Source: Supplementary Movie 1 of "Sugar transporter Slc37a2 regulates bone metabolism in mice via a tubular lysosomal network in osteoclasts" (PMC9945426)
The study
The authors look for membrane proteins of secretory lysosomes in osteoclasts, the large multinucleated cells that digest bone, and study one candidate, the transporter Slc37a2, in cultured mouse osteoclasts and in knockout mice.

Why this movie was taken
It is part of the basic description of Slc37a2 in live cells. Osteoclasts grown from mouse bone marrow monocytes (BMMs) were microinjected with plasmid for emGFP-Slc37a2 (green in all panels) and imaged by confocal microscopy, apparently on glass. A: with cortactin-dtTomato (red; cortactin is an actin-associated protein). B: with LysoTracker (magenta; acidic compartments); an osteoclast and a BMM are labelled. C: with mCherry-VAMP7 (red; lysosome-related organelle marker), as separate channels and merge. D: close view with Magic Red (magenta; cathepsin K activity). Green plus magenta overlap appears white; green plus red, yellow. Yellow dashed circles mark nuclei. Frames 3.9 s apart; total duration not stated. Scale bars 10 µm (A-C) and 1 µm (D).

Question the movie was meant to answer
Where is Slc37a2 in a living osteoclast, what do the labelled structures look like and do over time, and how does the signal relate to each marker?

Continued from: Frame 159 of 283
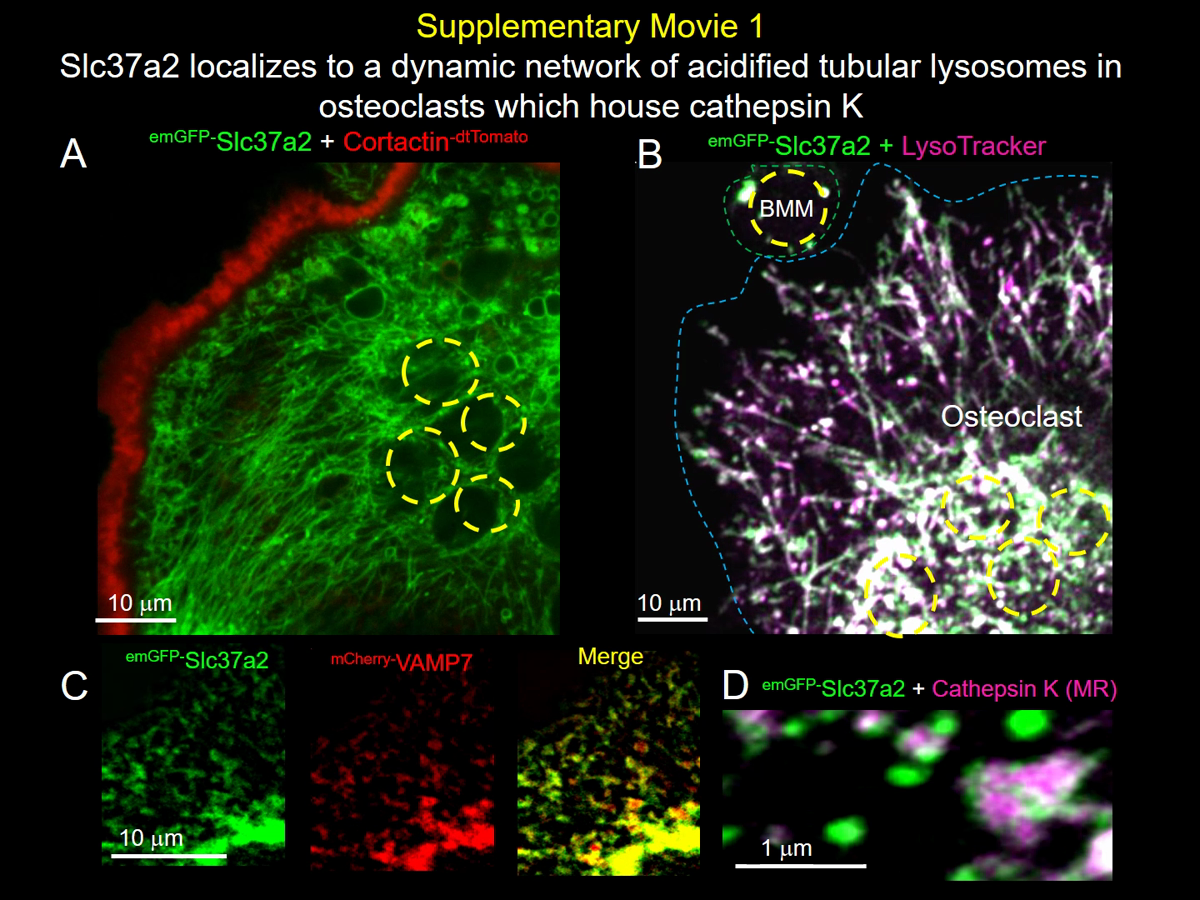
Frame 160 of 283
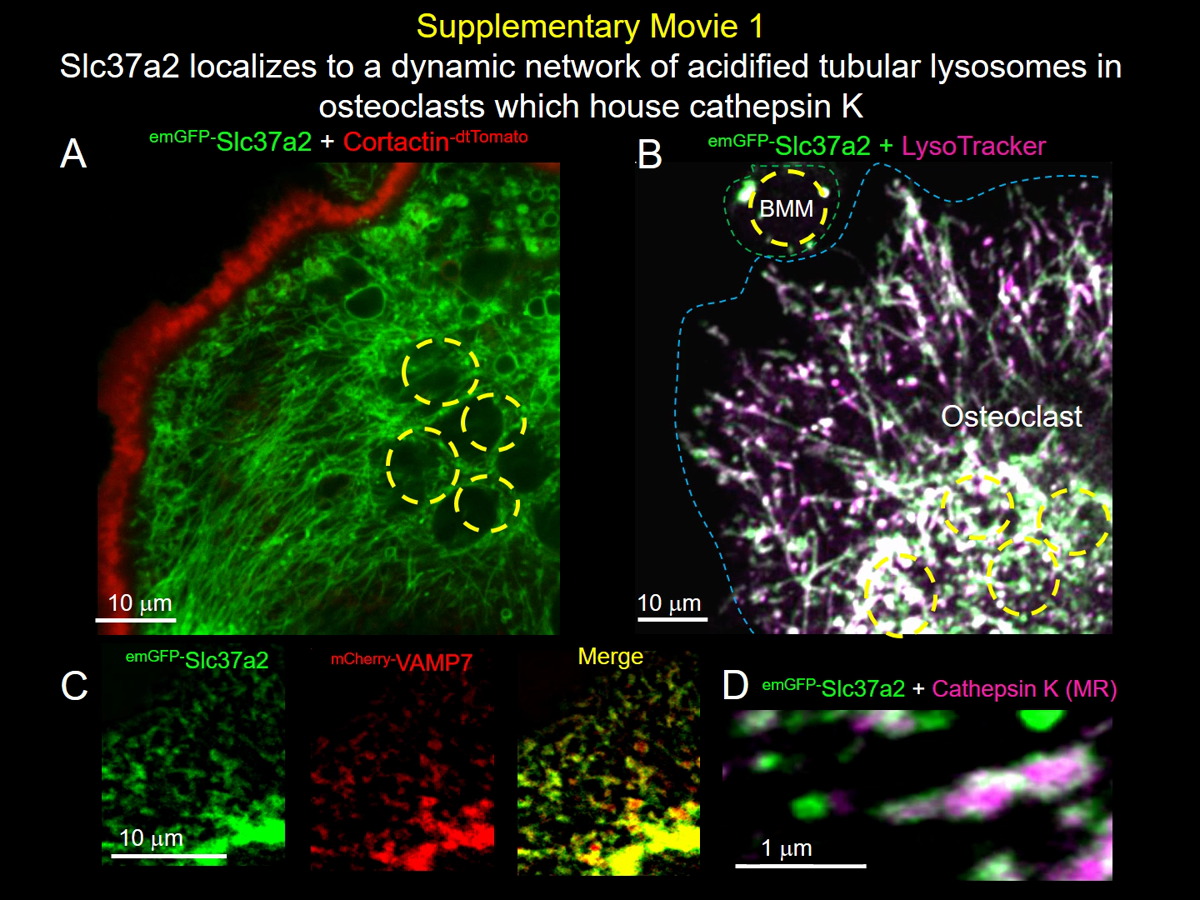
The cathepsin K-containing lysosome stretches from a broad, lobed body into a long, tapering one. Its Magic Red product now sits in two main foci joined by a Slc37a2-rich waist, with weaker product continuing into the tip. Pulling on one end, probably by a motor, would narrow the membrane and leave the contents in the wider parts, as beading in a stretched tubule would. The two foci could instead be two lysosomes lying end to end, since a continuous lumen cannot be resolved, and rotation into the focal plane could add length. Product is clearly retained, so stretching does not empty the body.

Neighbouring Slc37a2 bodies rearrange in the same step, one now beside a small product spot with little overlap. The order matches the early lobed-to-beaded change, so this is probably replayed and gives no reliable speed.

The LysoTracker-positive network, VAMP7 network, cortactin belt and BMM spots do not visibly change.

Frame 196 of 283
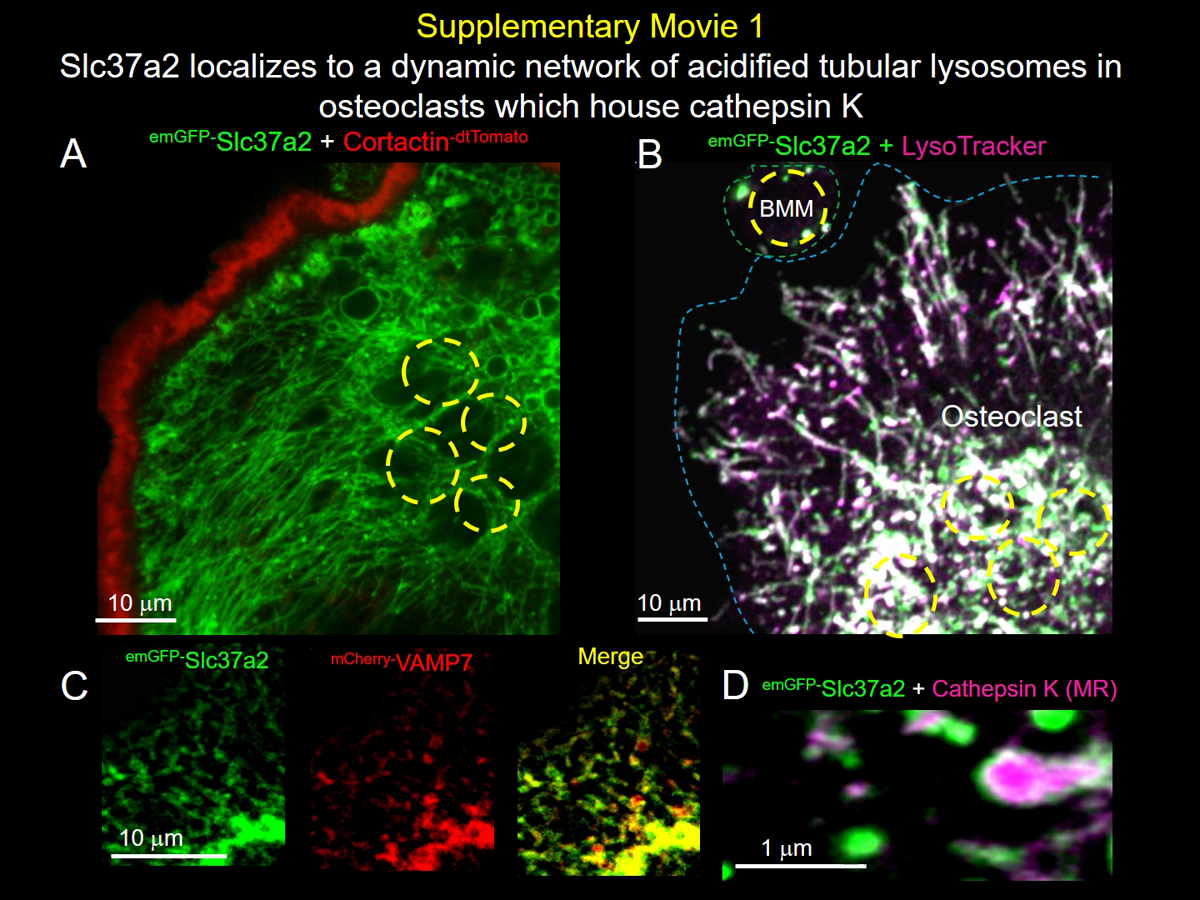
The cathepsin K-containing lysosome shortens from a tapering body through a broad, two-lobed stage into a rounded one with a tail. Its separate Magic Red patches gather into one bright core ringed by Slc37a2 membrane, so consolidation keeps the cargo. Relaxed tension or fusion of lobes would explain this, with focus contributing. The sequence is the earlier rounding replayed.

In the LysoTracker-labelled osteoclast, also replaying, a long acidic strand into the perinuclear cluster becomes more continuous, and late on the peripheral strands rearrange and one curls. Movement along tracks fits. The BMM's spots redistribute without forming tubules.

The cortactin-labelled cell moves on without repeating. The belt advances slightly outward, and Slc37a2 tubules advance behind it, some regions by about half a micrometre, while still stopping short of it. The nuclei and the largest vacuole shift the same way, whereas the upper end of the belt hardly moves. That unevenness points to the cell spreading rather than the whole field drifting. A few VAMP7-rich round bodies keep their places among finer shared strands as the overall VAMP7 signal fades, probably by bleaching.

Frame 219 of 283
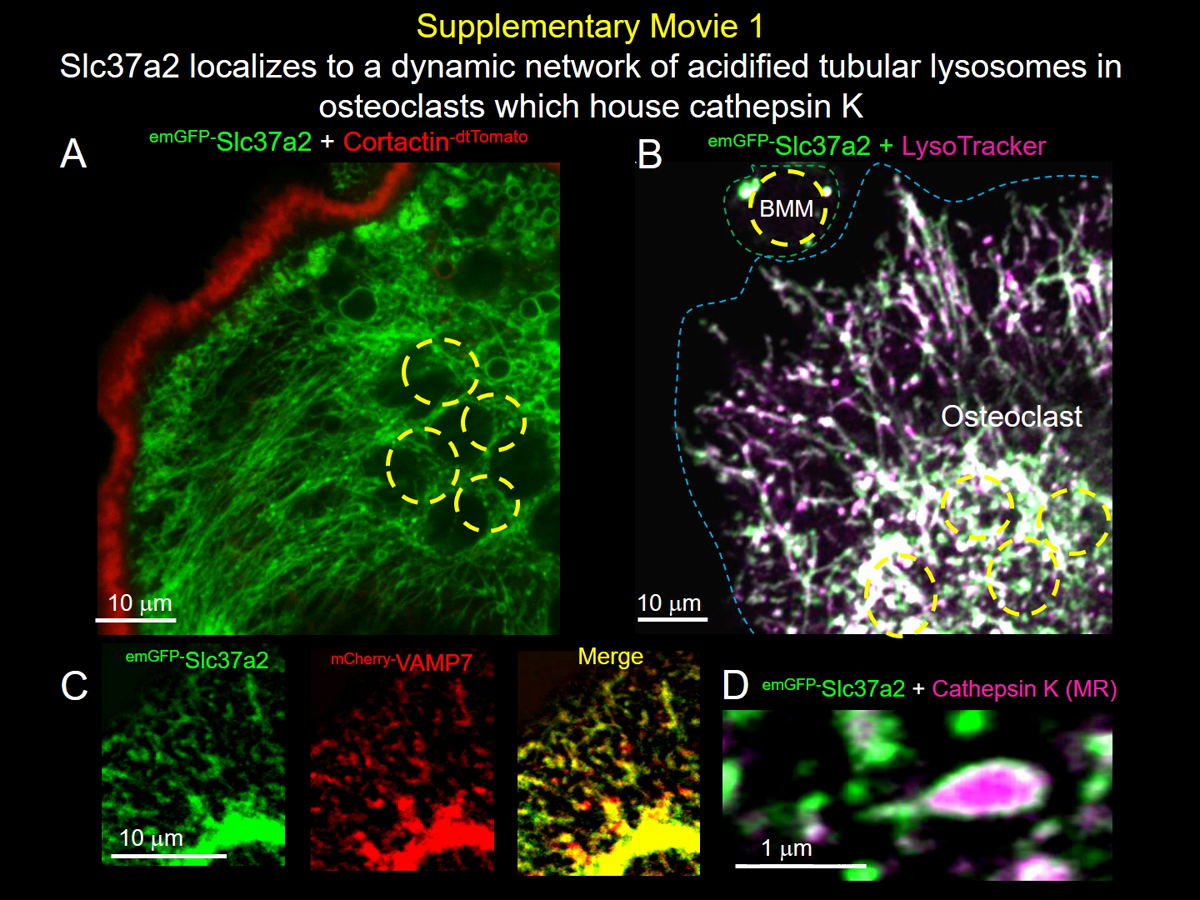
The cortactin-labelled osteoclast keeps edging outward. Its belt narrows at the bend while the Slc37a2 tubule front advances behind it by about half a micrometre, and the nuclei lie still further toward the edge, consistent with slow spreading. This view shows no restart, so these changes are real and gradual.

The other views repeat themselves. The cathepsin K-containing lysosome loses its tail and rounds up, its Magic Red core intact; the long tubule that follows appears together with new neighbours, so the close-up has restarted, and the later loss of that tubule down to a stub is the early event again. The sequence supports reversible shape change with cargo kept, in one lysosome.

In the LysoTracker-labelled osteoclast, the whole network switches back to its opening arrangement, so the longer, curled strands are not outward transport. After the restart, tubules bend and cross as before around the persistent perinuclear cluster. LysoTracker-rich spots with little Slc37a2 again show that not every acidic organelle carries it strongly.

Late on, VAMP7 and Slc37a2 brighten together as the dense region changes outline. That is a restart with bleaching undone, since VAMP7 signal had fallen to under half, rather than VAMP7 recruitment.

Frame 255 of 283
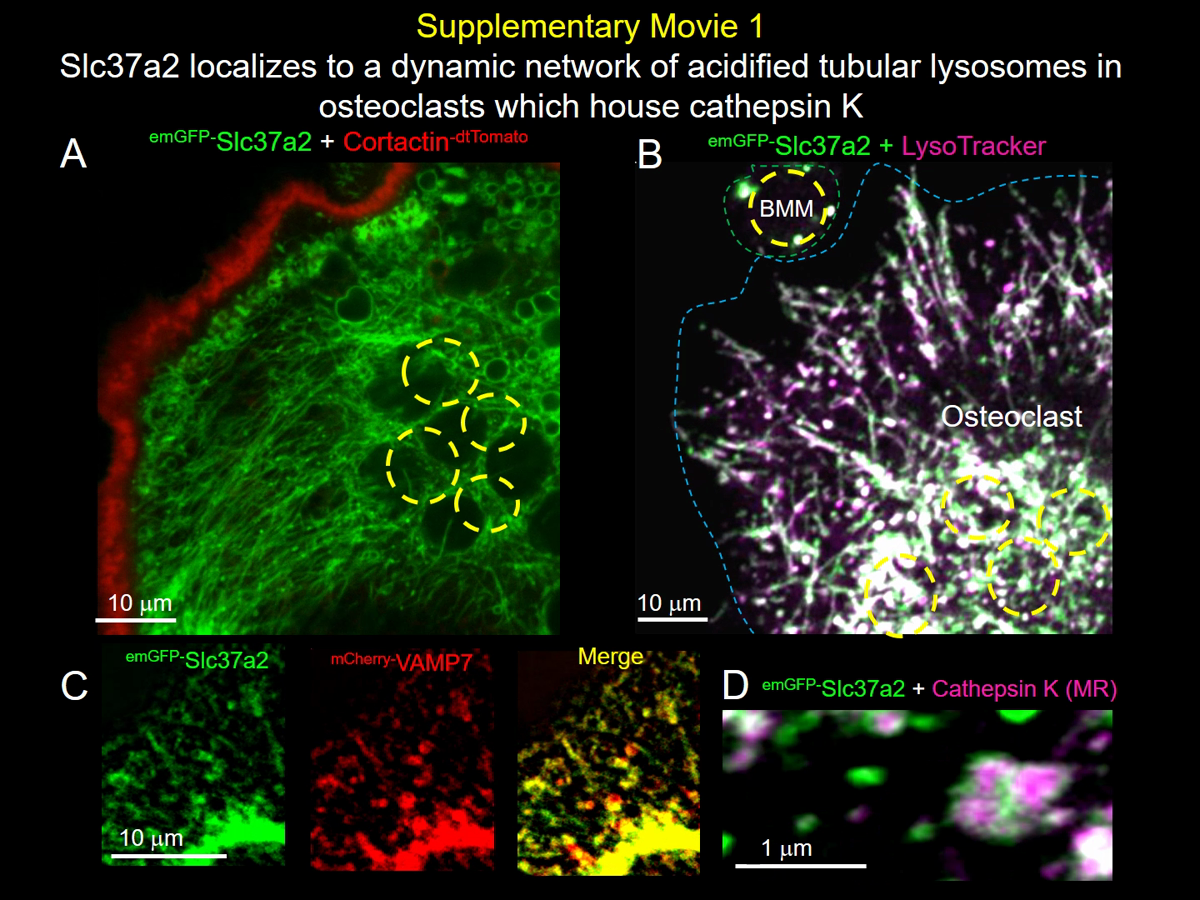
The cathepsin K-containing lysosome passes from a body with a stub, through a wedge and a lobed form, to a compact oval, then extends again and becomes a broad, multi-lobed body. Magic Red product ends up in several patches divided by Slc37a2-positive membrane, so the cargo is repartitioned, not visibly released. Shifting motor pull and fusion or tethering with a neighbour remain the likely causes. This is the third showing of the same lysosome.

In the LysoTracker-labelled osteoclast, acidic strands near the edge straighten into more separate, parallel tubules around the persistent perinuclear cluster. Sliding along shared tracks would give this, but it too is replayed, as are the VAMP7-rich bodies and strands, now in their second pass.

The cortactin-labelled cell supplies the new event. Near the nuclei, a nearly round Slc37a2-rimmed vacuole becomes deeply notched and stays so for most of the interval, with a sharp bright corner at the rim. The hollow faces a dark, unlabelled vacuole-like body, and the area stays about 16 µm² where the outline is cleanest. Indentation by that neighbour therefore fits better than fusion, which should enlarge the vacuole. Most tubules still stop behind the cortactin belt, and the BMM's spots redistribute without forming tubules.

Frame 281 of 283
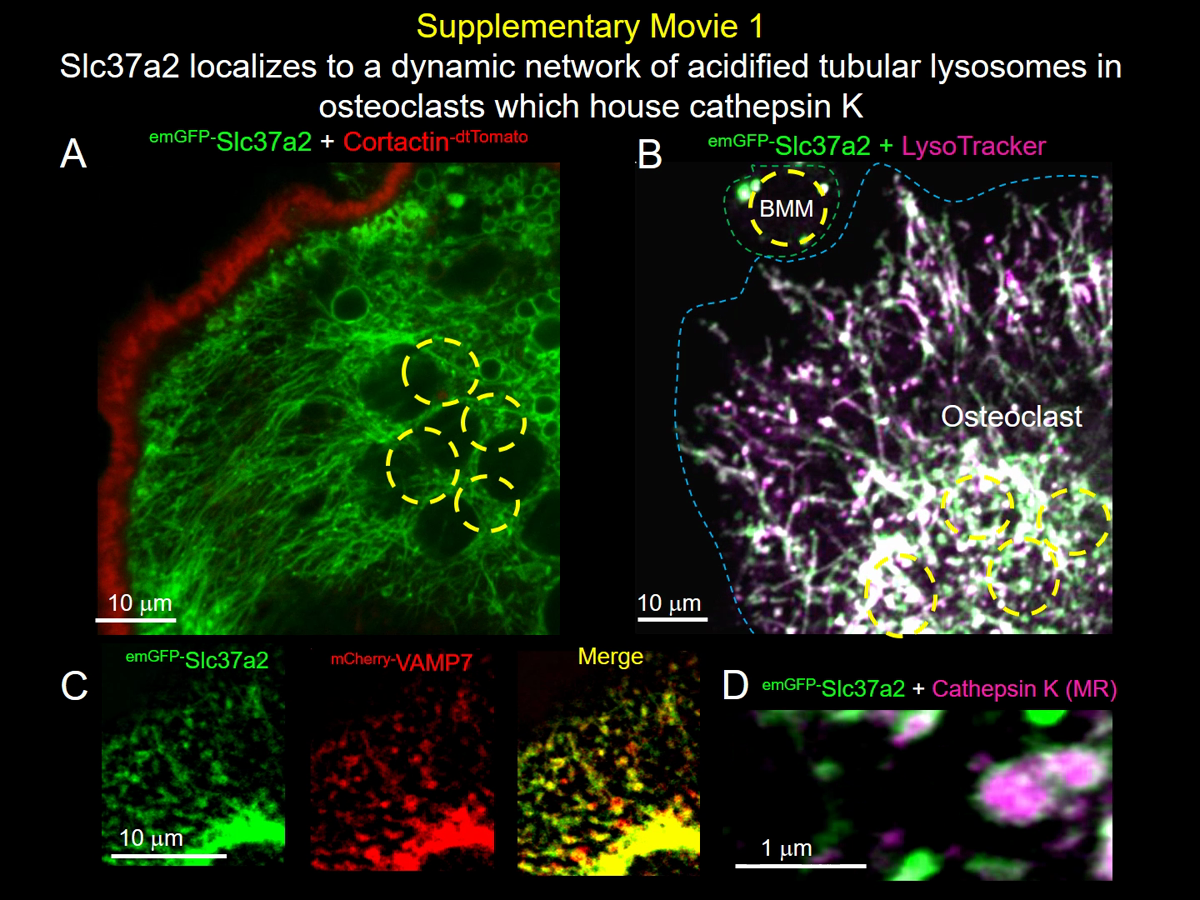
In the cortactin-labelled cell, the notched Slc37a2-rimmed vacuole becomes round again between one image and the next. Its area stays near 16.5 µm², so fusion is unlikely; the dark neighbour's pressure probably eased and membrane tension restored the curve. Together with the notching just before, this shows a vacuole that is soft and deformed by its surroundings. The belt narrows, with most tubules still behind it, and the nuclei lie well toward the edge of their marked outlines.

The cathepsin K-containing lysosome stretches from a multi-lobed body into a tapering, two-focus form, then shortens and gathers its Magic Red product into one main core with a smaller attached lobe. Slc37a2 membrane still surrounds the product, so lengthening and recoil do not visibly empty the lumen. This is the same lysosome replayed.

In the LysoTracker-labelled osteoclast, the whole network switches together partway through to the familiar curled edge tubule and near-parallel strands, marking another restart. The strands then cross into branched patterns while the perinuclear cluster holds, as sliding along tracks would produce. The VAMP7 view also repeats its early images, with round bodies and shared strands both present, and the BMM's spots still form no tubules.

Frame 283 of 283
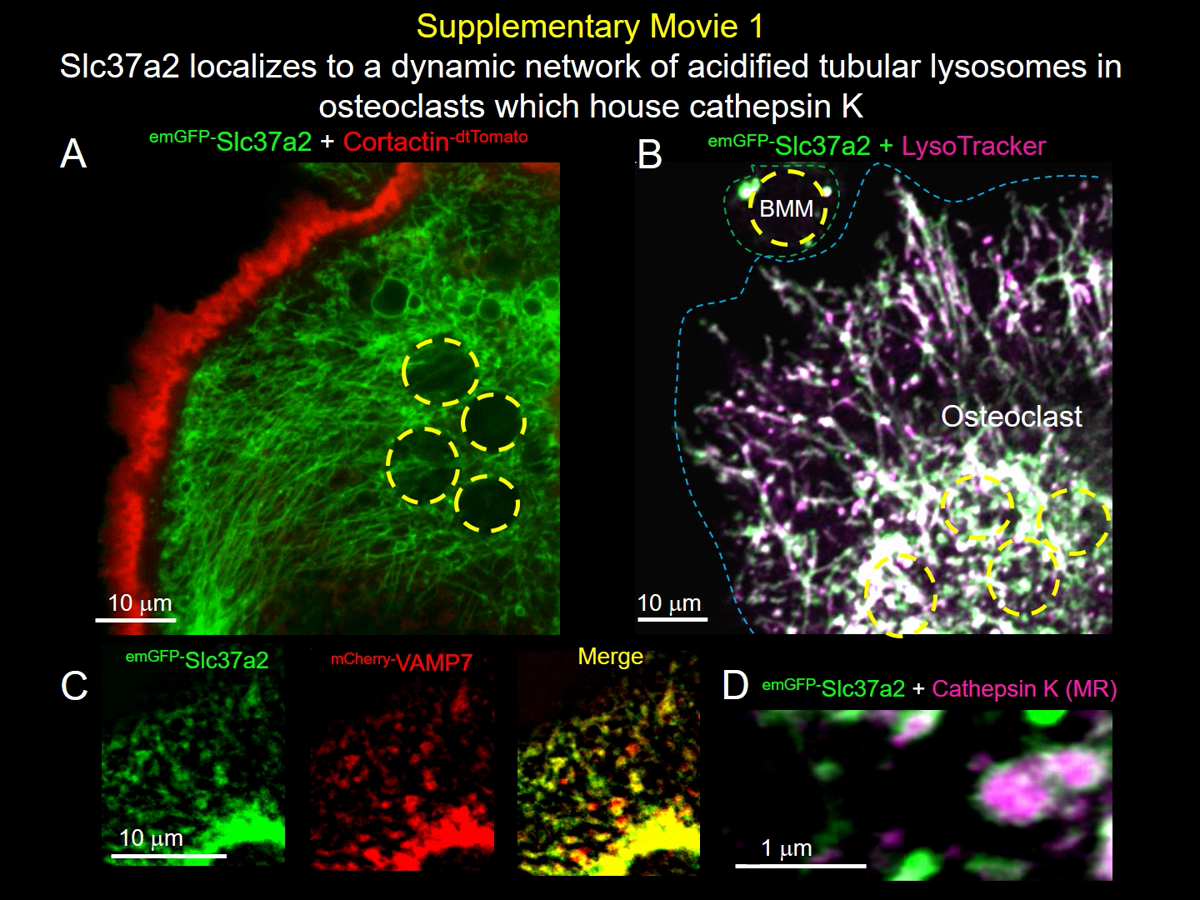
The cortactin-labelled osteoclast has returned to the start of its sequence: tubules, vacuoles, belt and nuclei all change together, and the dark nuclei now fill their dashed outlines. Just before, these nuclei lay displaced from them. That comparison reveals slow changes over one continuous record: between start and end, nuclei shift about 4-5 µm toward the belt, and the belt's inner edge and the Slc37a2 tubule front move outward by about 4 µm along the side of the cell, consistent with gradual spreading. The upper end of the belt hardly moves, so field drift alone does not explain it. Slc37a2 tubules still stop behind the belt, so the network adjusts with the edge. The dimmer cortactin at the end could be bleaching rather than loss from the belt.

The Slc37a2-rimmed vacuole is notched again only because the opening image is back. Its change from round to notched and back before this point was real, and fits pressure from a neighbour.

The LysoTracker-labelled osteoclast makes one small replayed step, its branched strands shifting slightly while the perinuclear cluster holds. VAMP7 bodies poor in Slc37a2 persist, and the cathepsin K-containing lysosome is a held image.

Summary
The osteoclast keeps Slc37a2 in a radial network of acidic, lysosome-related tubules around a crowded perinuclear cluster. The overall layout lasts while single tubules bend, extend and cross. Transport along microtubules with fission and fusion is likely, as kinesin-driven lysosome tubulation in other cells shows (PMC10203878), but neither tracks nor motors are labelled here. The neighbouring BMM shows only spots.

The four views run at different rates and repeat. The cortactin view is continuous until frame 283 (64 images). The LysoTracker view has 24 images and restarts at frames 68, 134, 200 and 266; the VAMP7 view has 78 and restarts at 219; the close-up has 17 and restarts at 105 and 208. If every 3.9 s image was kept, they cover about 4, 1.6, 5 and 1 min, not 18 min.

One lysosome holding cathepsin K product starts as a swelling with a tubule, rounds up by frame 32, becomes lobed by frame 44, a beaded tubule by 56, lobed again by 62 and compact by 98. Its cargo stays visible throughout; later cycles are replays.

In the cortactin cell, the belt's inner edge and the tubule front advance about 4 µm along the side of the cell (frames 1-282), and nuclei shift 4-5 µm the same way while the belt's upper end stays put, suggesting slow spreading. A dense Slc37a2 patch grows behind the belt (frames 1-104).

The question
Partly, but clearly for location. Slc37a2 lies on long, branching tubules, perinuclear organelles and vacuole rims. Most tubules stop behind the cortactin belt, even as it advances (frames 1, 105, 281). Many are LysoTracker-positive, though some acidic spots carry little Slc37a2 (frames 1, 123). VAMP7 largely shares the network, but VAMP7-rich round bodies can be Slc37a2-poor and nearly stationary while tubules rearrange around them (frames 104-211). Slc37a2 surrounds Magic Red product in a swelling (frame 1) and in elongated or lobed forms (frames 44, 56); the shape changes are followed in one lysosome, but a second product-filled body lies beside it (frames 20-44). Remodelling is clear, but its speed, fusion, fission and secretion are not.

The protein is introduced by plasmid, so its native abundance remains open. Tubules as such are not an artefact of that: a companion movie of LysoTracker without tagged Slc37a2 also shows them on glass, and an acidic network inside the actin ring on bone. Another shows many BMMs with compact Slc37a2 signal.

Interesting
1. Tubules mostly stop behind the cortactin belt and advance with it. Actin may bar them, or their tracks may end there; the sealing zone on bone is likewise described as free of organelles (PMC5979552). I am confident of the boundary, not the cause. Labelling microtubules and imaging before and after belt disruption, on glass and bone, would test this, and would show whether the dense Slc37a2 patch behind the belt is membrane waiting to fuse.

2. Slc37a2 rims large vacuoles. One is deeply notched between frames 222 and 253 and round by 257 without changing area, probably because a dark neighbour pressed on it; fusion is not supported. Elsewhere a small vacuole carries a cortactin rim and little Slc37a2, as an actin-coated macropinosome might (PMC8590015), so vacuoles differ in origin. Dextran uptake, LysoTracker in the same cell and tagging the endogenous protein would separate these.

3. The cathepsin K-containing lysosome changes shape while keeping its product, mostly in its wider parts. Tubules might export membrane while sparing cargo. The shape changes are likely real, but one lysosome, possible focus shifts and replays limit confidence. Fast volumetric imaging of many lysosomes, with photoactivated lumen and membrane markers and kinesin or dynein inhibition, would test this.

